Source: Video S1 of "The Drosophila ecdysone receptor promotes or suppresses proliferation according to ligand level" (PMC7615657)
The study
The authors ask how the steroid hormone 20-hydroxy-ecdysone (20E) and its receptor EcR control growth and proliferation in Drosophila wing precursors, using genetics, cultured wing discs, RNA sequencing, synthetic reporters and modelling.

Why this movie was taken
It is part of the characterisation of a new reporter, 10xERE-NLS4xNG, in which EcR response elements and a minimal heat shock promoter drive a nuclear-targeted tetramer of NeonGreen. It is designed to fluoresce where EcR signalling is active. Left: a live transgenic pupa, with NeonGreen fluorescence in grey; the thin outline appears to be the hand-drawn region used for measurement. Right: a graph of mean intensity (arbitrary units) against time in hours APF (after puparium formation), drawn as the movie plays. A single focal plane was recorded every 20 min with a 4x objective. The printed clock (hours:minutes) runs from 01:40 to 67:00. The length of the scale bar is not stated. The authors note that NLS4xNG reporters give non-specific signal in the trachea.

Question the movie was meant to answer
Does reporter fluorescence change in a living pupa over time, and if so, when and where?

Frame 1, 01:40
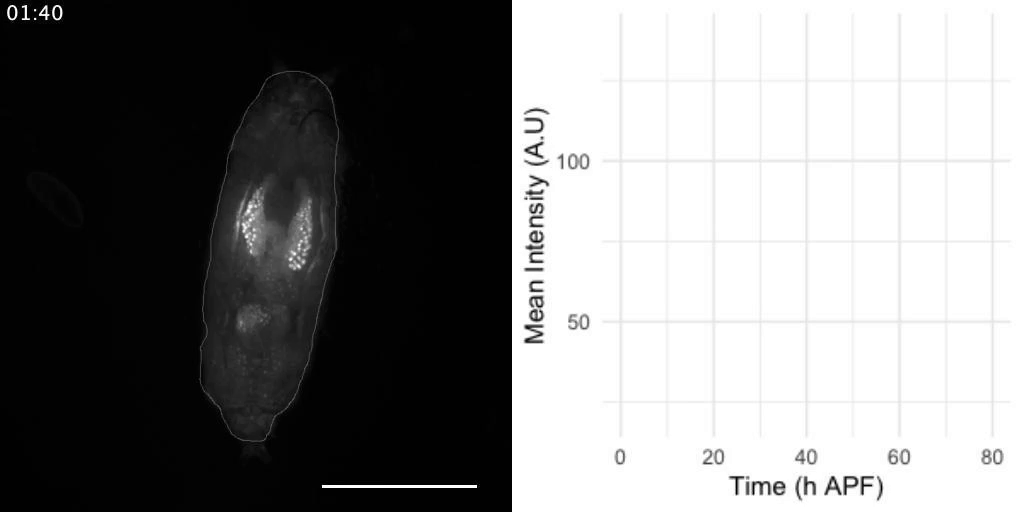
The system is a whole prepupa less than two hours into metamorphosis, a transition timed by pulses of 20E. From other work, the prothoracic gland releases ecdysone, peripheral tissues convert it to 20E, and 20E binds EcR and its partner Usp on DNA. Without hormone this complex can repress its targets; with hormone it activates them. One pulse triggers puparium formation, a smaller one comes near 10 h APF, and a broad, high pulse follows on the first and second days of pupal life. The reporter turns EcR-driven transcription into nuclear NeonGreen, so the movie asks whether its output follows these pulses, and in which tissues.

At present most of the body is dim. The strongest signal comes from two elongated, paired organs packed with large, separate bright nuclei, most likely the salivary glands, whose polytene cells are highly responsive to 20E. This fits activity left from the pulse at pupariation, although many gene copies, stable NeonGreen or basal activity of the heat shock promoter could contribute. A weaker cluster of nuclei farther back is probably gut or fat body. The streaks flanking the glands may be tracheae, where signal is non-specific. The graph is still empty, so this is only a starting point.

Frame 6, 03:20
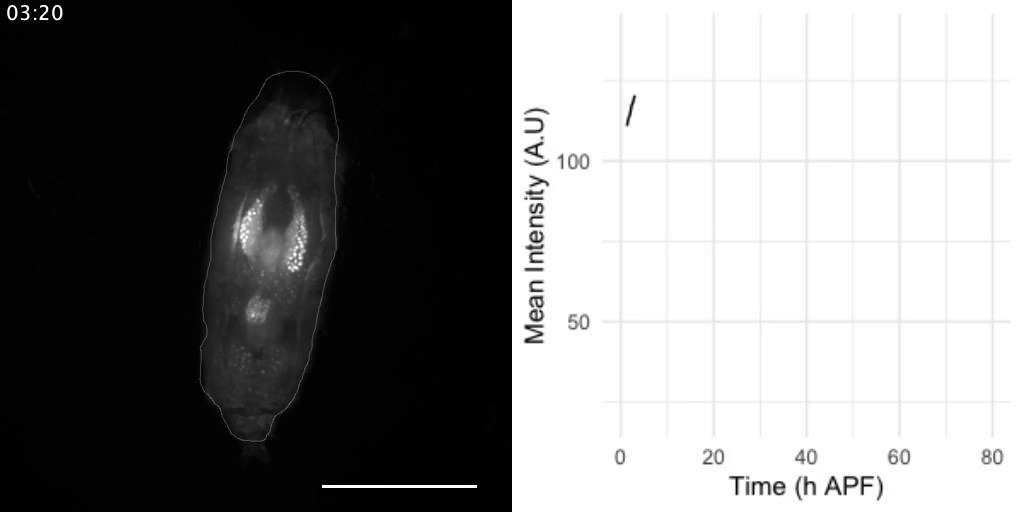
The reporter's output rises modestly while the prepupal organs shift inside the case. The graph climbs fairly steadily from about 111 to 120, roughly 8%, but this need not mean that 20E is still rising. From other work, the pupariation pulse is declining by now, so NeonGreen made from earlier transcripts and still maturing could account for the increase, as could bright tissue moving into the focal plane.

The salivary glands remain the strongest source, with no clear sign of breakdown. A diffuse midline mass between their rear ends becomes brighter, perhaps the anterior midgut. Behind it, the nuclear cluster changes shape and draws together into a compact, brighter group near the midline. Moving as one coherent unit favours gut over fat body, and contraction would concentrate its nuclei without new EcR activity.

At the head end, the dim tissue pulls back, leaving a darker tip, which is probably early withdrawal from the puparial case.

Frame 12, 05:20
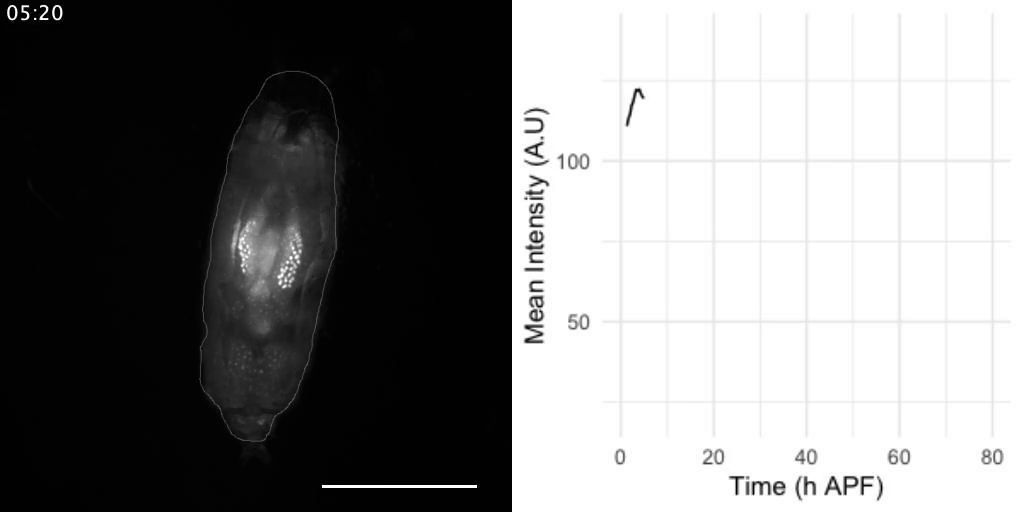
The reporter's output peaks and starts to fall, as the hormone-low interval after the pupariation pulse would predict. The graph levels off near 122 at about 03:40 to 04:20, then slips to about 120. This drop of roughly 2% is sustained but too small to date the end of EcR activity: mature NeonGreen probably outlasts its transcription, and moving organs alter what lies in the focal plane.

The gut appears to be reorganising. The compact nuclear cluster travels forward until it meets the rear of the midline mass, its nuclei blurring as it goes, while that mass spreads into the dark gap between the glands. From other work, the larval midgut shortens and condenses in the prepupa, which fits. A second diffuse mass follows behind.

The salivary glands shift rearward, their nuclei still bright and discrete, so their breakdown has not visibly begun. Scattered nuclei in the rear abdomen become somewhat clearer, either through new reporter output or by entering focus.

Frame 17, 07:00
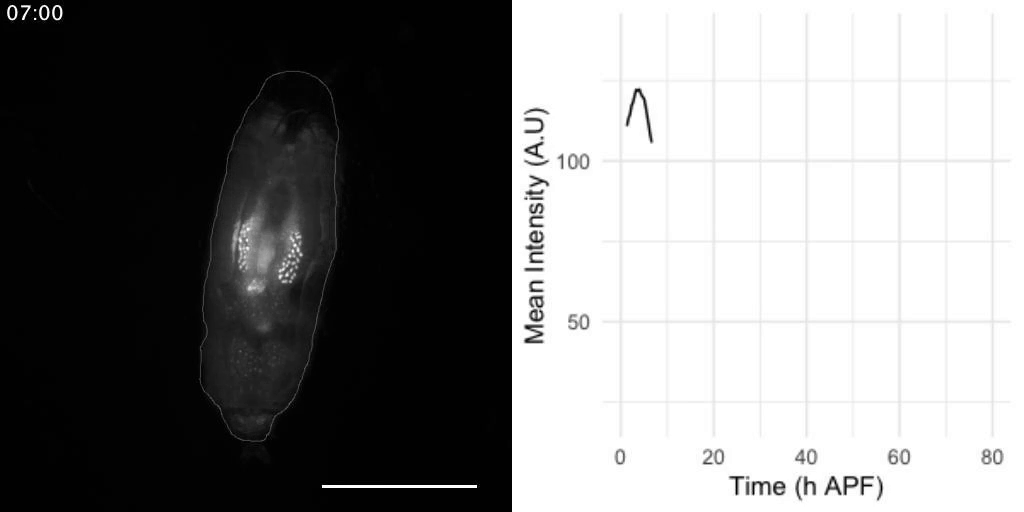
The reporter's decline is now clear: the graph falls almost steadily from about 120 to 106, roughly 13% below its peak, which supports a hormone-low interval between the pupariation pulse and the one expected near 10 h APF. The loss comes mostly from the dim body, including the head end and rear abdomen, where the scattered nuclei fade along with the haze around them. NeonGreen turnover without replacement would explain this, but tanning of the puparial case, bleaching or tissue leaving focus could also dim broad areas, and the graph cannot separate them.

The salivary glands keep bright, discrete nuclei and an intact outline. Their polytene cells probably hold a large, slowly cleared NeonGreen pool, so this persistence need not mean ongoing EcR activity.

Against the trend, the compact nuclear cluster behind the midline mass sharpens and brightens, mainly in the last 20 min. Such a sudden gain suggests gut contraction or movement into focus rather than new transcription.

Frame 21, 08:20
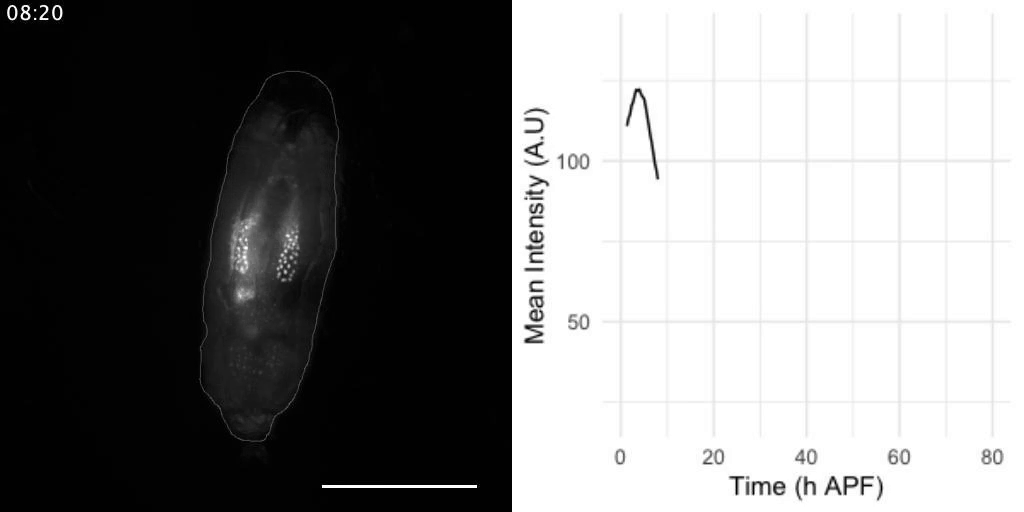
The prepupa is still in its declining phase, with no sign yet of a response to the pulse expected near 10 h APF. The graph falls from about 106 to 94, now roughly 23% below its peak, at a nearly constant rate. That fits NeonGreen loss outpacing synthesis after the pupariation pulse, although case tanning or bleaching could also produce a smooth decline.

Part of the loss now comes from the gut region. The diffuse midline mass between the salivary glands fades steadily until little remains, and the mass farther back dims too. Meanwhile the compact cluster stays bright but slides rearward and off the midline, to lie behind one gland. Behind the other gland, a dark pocket deepens and spreads to nearly half its earlier brightness. From other work, an air bubble grows in the abdomen before pupal ecdysis (PMC8331185), so this is probably the bubble pushing tissue aside, though tissue leaving focus could look similar. The displacement means that the midline dimming need not report EcR shutdown.

Both salivary glands keep discrete, bright nuclei, so their cells still appear intact. A faint arch ahead of them becomes clearer, but its identity is uncertain.

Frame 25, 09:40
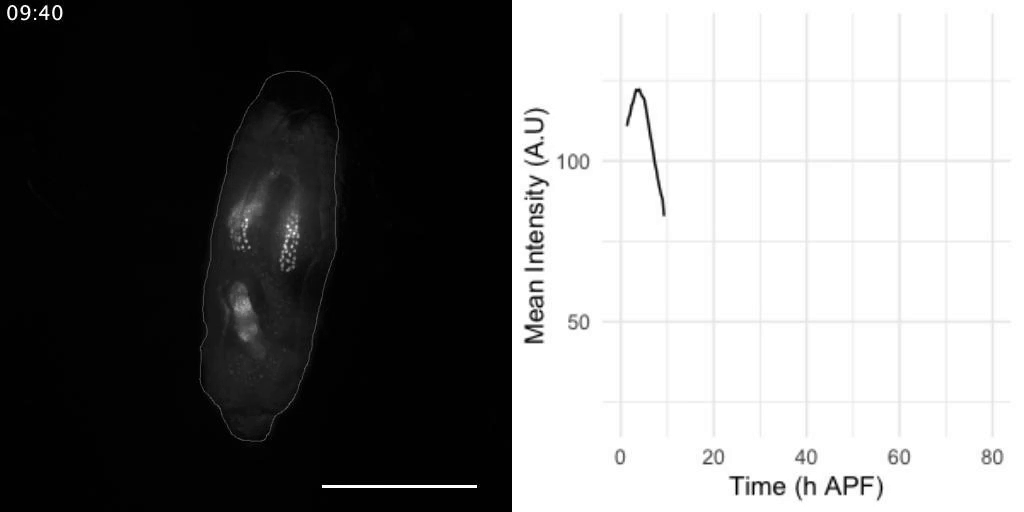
The prepupa's internal organs are abruptly rearranged just before the expected 10 h APF pulse, while reporter output keeps falling. Until 09:20, diffuse gut tissue fills in between the compact cluster and the nearby salivary gland. By 09:40 it has swung rearward as a banded, elongated body, leaving a dark gap. This supports the gut identification, probably a condensed larval midgut. A jump within 20 min implies mechanical displacement, perhaps by body-wall contraction or the abdominal gas bubble known at this stage.

Both glands' rear ends move forward. The gland beside the gut shows fewer sharp nuclei and more haze, but because this coincides with the shift, tilting out of focus is likelier than cell death; the other gland's nuclei stay discrete.

The graph eases from about 94 to 88, then drops to about 83, roughly 32% below its peak. That last step probably includes tissue leaving focus, so it cannot be read as faster EcR shutdown. No new reporter response is evident.

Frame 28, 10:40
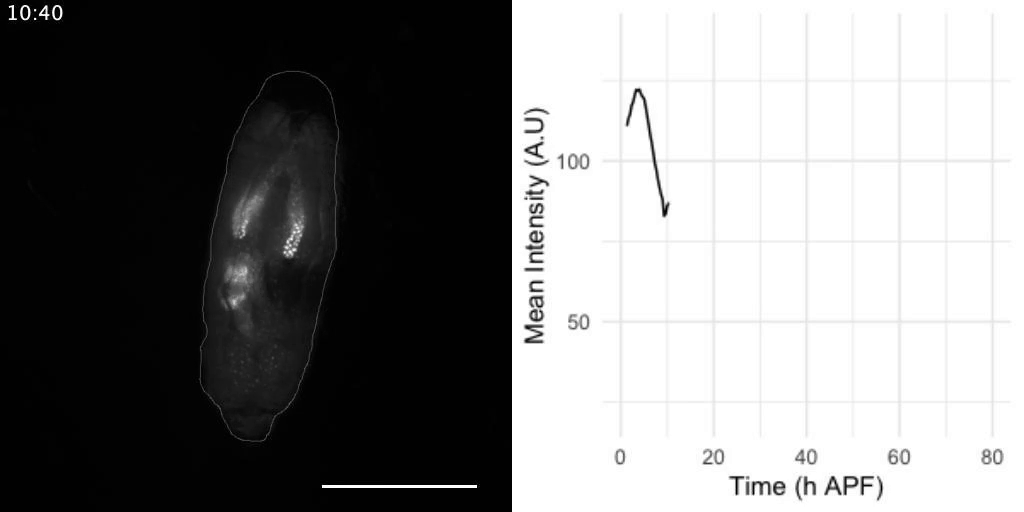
The prepupa's reporter decline stops and turns into a small rise, at about the time of the expected 10 h APF pulse. The graph holds near 83 until 10:00, then climbs to about 87, so renewed EcR activity is a reasonable candidate. The evidence is still weak, because the first gain coincides with another abrupt organ shift, and new NeonGreen should lag hormone by the time needed for transcription, translation and maturation.

Between 10:00 and 10:20 the gut swings back forward toward the nearby salivary gland and broadens. At the same time the dark pocket behind the other gland, which had partly filled during the previous shift, darkens again. Gut and pocket changing together supports mechanical displacement, probably around an abdominal air bubble, although tissue leaving focus would also darken the pocket.

Both glands draw slightly forward. In the gland farther from the gut, nuclei crowd together and brighten, through gland shortening, tilting or new reporter output; their discreteness argues against breakdown so far. Scattered nuclei in the rear abdomen become more numerous on both sides of the midline, by induction or by entering focus.

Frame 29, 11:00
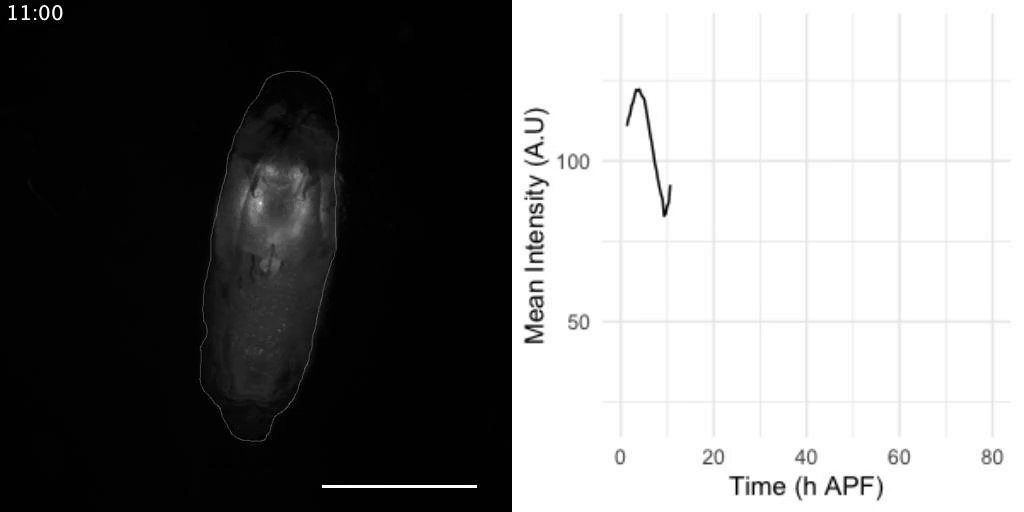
The prepupa reorganises its whole interior within 20 min, probably as the air bubble is forced out of the abdomen and pupal ecdysis begins. From other work, ecdysis movements expel this bubble into the puparial case, then push the air rearward and later forward, before the head everts (PMC8331185). The dark pocket behind the gland has filled, the rear tip has lost about half its signal, and the dark zone at the head end deepens. All fit a displaced bubble and a body withdrawing from the case, but an everted head is not yet clear.

The salivary glands' discrete nuclei give way to a diffuse frame of signal in the front half, and the gut mass leaves its off-midline position. So sudden a loss favours displacement under scattering tissue over gland death, which normally comes hours later. New dark, paired lines near the midline, and a faint lobe along one flank, are probably the first outlines of legs and a wing reaching the body surface.

The graph climbs from about 87 to 92 as haze spreads through the abdomen. Renewed EcR output remains possible, but redistributed tissue could produce this rise too.

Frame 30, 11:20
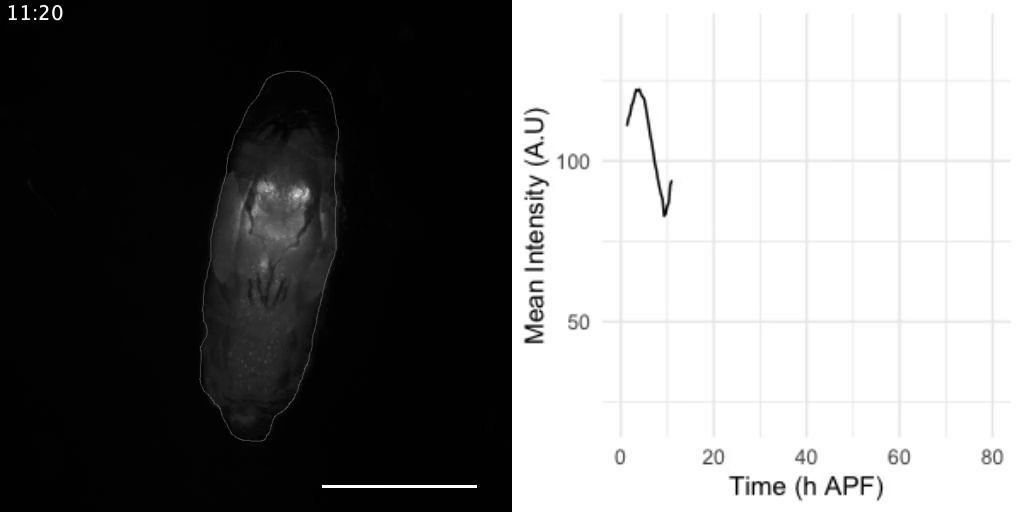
The prepupa takes on pupal form within 20 min: its head has probably everted, and its legs and wings are extending along the ventral side. A dim, lobed head now lies ahead of the thorax, with a clear front edge; the dark streaks beyond it may be cast larval mouthparts. A smooth, round-ended wing stands out along one flank, with a fainter counterpart opposite. Between them, the dark lines that border the legs lengthen toward the abdomen and multiply. From other work, body-wall contractions raise internal pressure that forces the head out and pushes the legs and wings to the surface and elongates them (PMC8331185).

The thoracic tissue also shifts rearward: the bright pair retreats from the head end, while some signal re-enters the rear tip.

The bright pair regains granular, nucleus-like detail, so it may be salivary gland tissue coming back into focus, which argues against gland death. The graph rises only from about 92 to 94, so displacement could still account for it without new EcR output.

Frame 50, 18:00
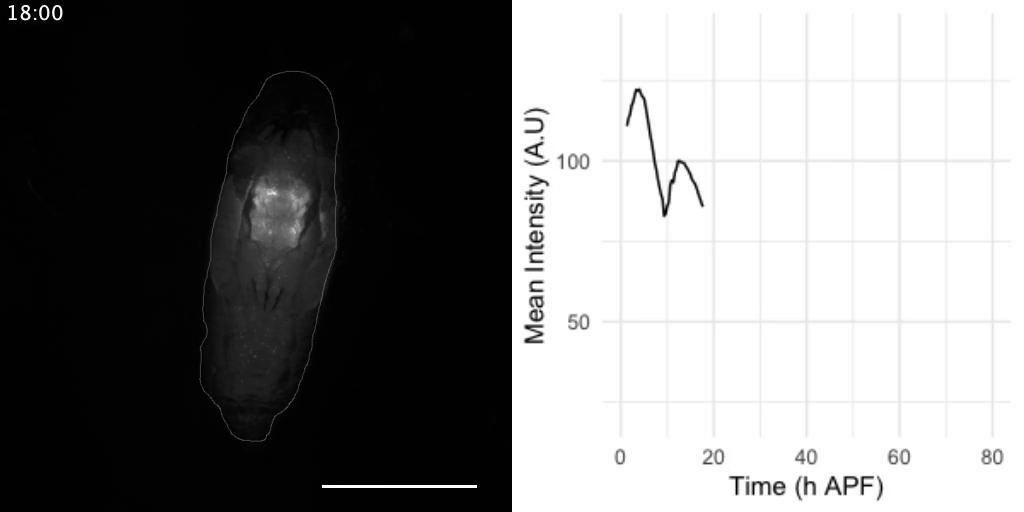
The pupa has now largely completed its ecdysis, and its reporter passes through a second, smaller peak. Wing and leg outlines change little after 12:20, yet the graph climbs from about 94 to 100 near 13:00, then falls steadily to 86. Some of that rise comes after the main rearrangement, so displacement explains it less well; a delayed EcR response to the roughly 10 h APF pulse is now more credible. The decline probably reflects NeonGreen loss after that pulse, before the larger pupal one raises output, though bleaching remains possible.

The bright thoracic tissue drives part of this change. Its paired front ends brighten until about 13:40 to 14:40, then dim and blur as the whole becomes a squat, lobed block. If these are salivary glands, the timing fits their known death around 14 to 16 h APF, but tissue moving deeper could look similar.

Scattered abdominal nuclei change pattern between frames, suggesting loose cells, probably dissociated larval fat body.

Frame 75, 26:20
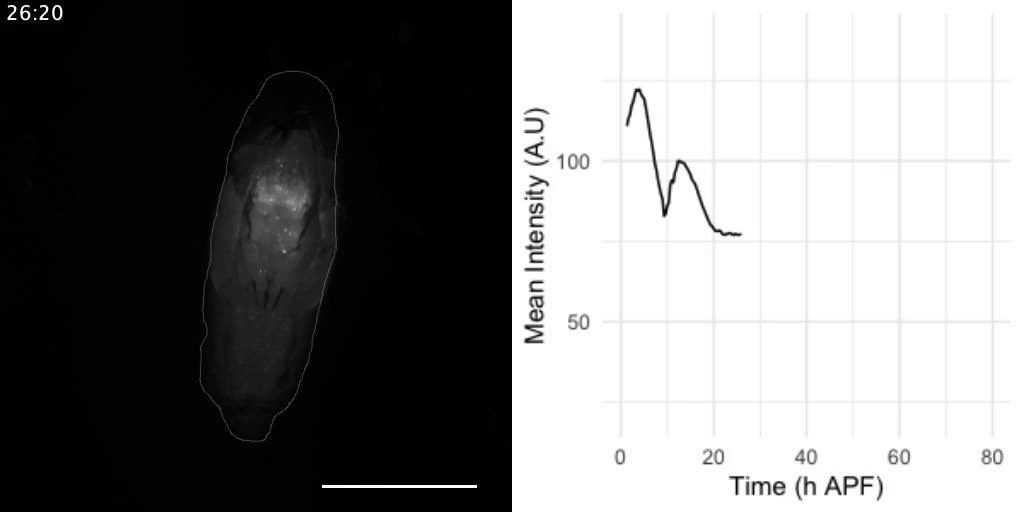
The pupa's reporter output stops falling and settles on a plateau: the graph drops from about 86 to 78 by 20:40, then stays near 77 through 26:20. NeonGreen loss now seems roughly balanced by synthesis, which could mean that the broad pupal 20E pulse, known from other work to be building around now, is beginning to drive EcR. A floor of basal expression, autofluorescence or very stable NeonGreen would look the same, so only a later rise would support induction.

The thoracic block loses brightness toward its rear, leaving a band across its front, while discrete spots appear within and ahead of it. One very bright spot creeps rearward for over an hour near 24 h, whereas another shows up in a single frame. They are probably loose larval fat body cells or gland debris, rather than flashes of transcription. From other work, pupal fat body cells swim actively at about 3 µm/min (PMC12148041), fast enough to rearrange within 20 min. The block's persistence well past 16 h APF weakens my reading of it as salivary gland alone. Abdominal nuclei fade, and wing and leg outlines hold still.

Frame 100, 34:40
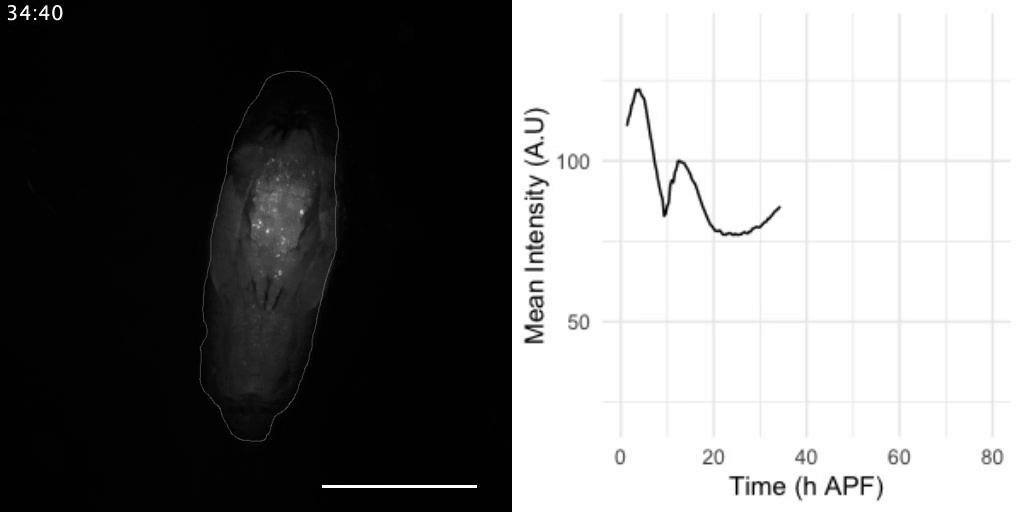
The pupa's reporter output is rising again, as expected if the broad pupal 20E pulse is now driving EcR. The graph leaves its plateau near 77 at about 28:00, climbs slowly to about 80 by 30:20, then faster to about 86 at 34:40. Unlike the rise around ecdysis, this one comes while wing and leg outlines hold still, so gross displacement explains it poorly. It also weakens the idea that the plateau was only a fixed floor, although accumulating autofluorescence could contribute. NeonGreen must be made and mature, so the hormone probably began rising earlier.

Most of the gain lies outside the bright thoracic block. The abdomen and the leg region brighten by roughly 20–25% and the wings by about 10%, while the block gains only about 4%, losing its bright front band as its rear fills in. A rise spread over many tissues fits a systemic hormone, though cells arriving over the legs add some of it. More discrete spots appear through the block and toward the leg tips and change arrangement between frames, which supports loose, swimming larval fat body cells.

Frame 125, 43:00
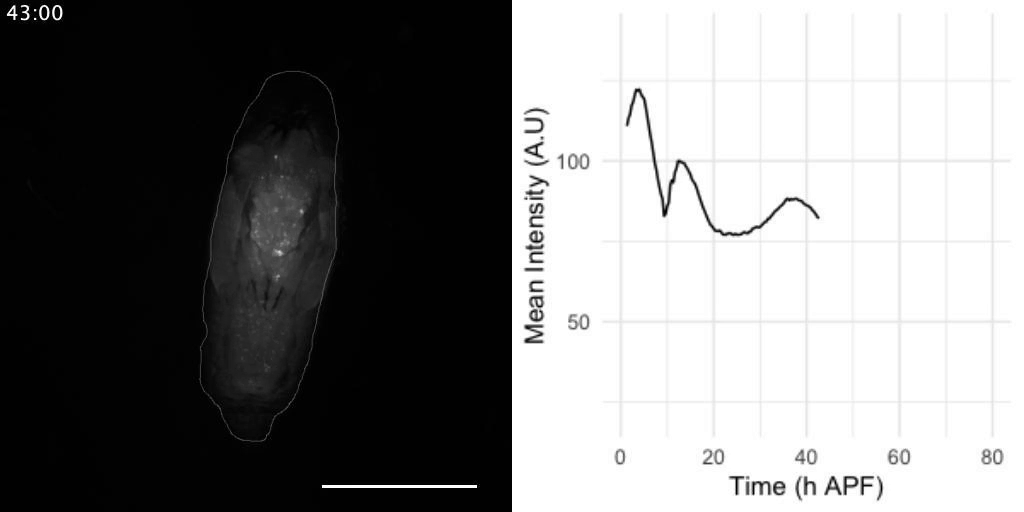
The pupa's reporter passes through a third peak and begins to fall, as expected if the broad pupal 20E pulse is now waning. The graph slows its climb near 36:00, holds at about 88 until roughly 39:00, then slips to about 82 by 43:00. From other work, the titre peaks near 30 h APF with a smaller peak near 40 h (PMC4883753), so a reporter crest several hours later fits the delay of making and clearing NeonGreen. The pupal pulse is also reported as larger than the pupariation one (PMC5155522), yet this peak is lower than those near 122 and 100. Whole-body reporter output therefore does not simply track hormone level; loss of strongly expressing larval tissue, case tanning, bleaching or altered EcR levels could all contribute.

The fall comes mainly from the thoracic block, which dims by about 16% and becomes more even as many of its bright spots disperse, while a few persist at its rear. The abdomen instead brightens by nearly 10%, and its fine scattered spots roughly double, starting at about 35:00–37:00. Loose fat body cells moving there or into focus would explain this as well as local induction, so the turn is not uniform across the body. Wing and leg outlines hold still.

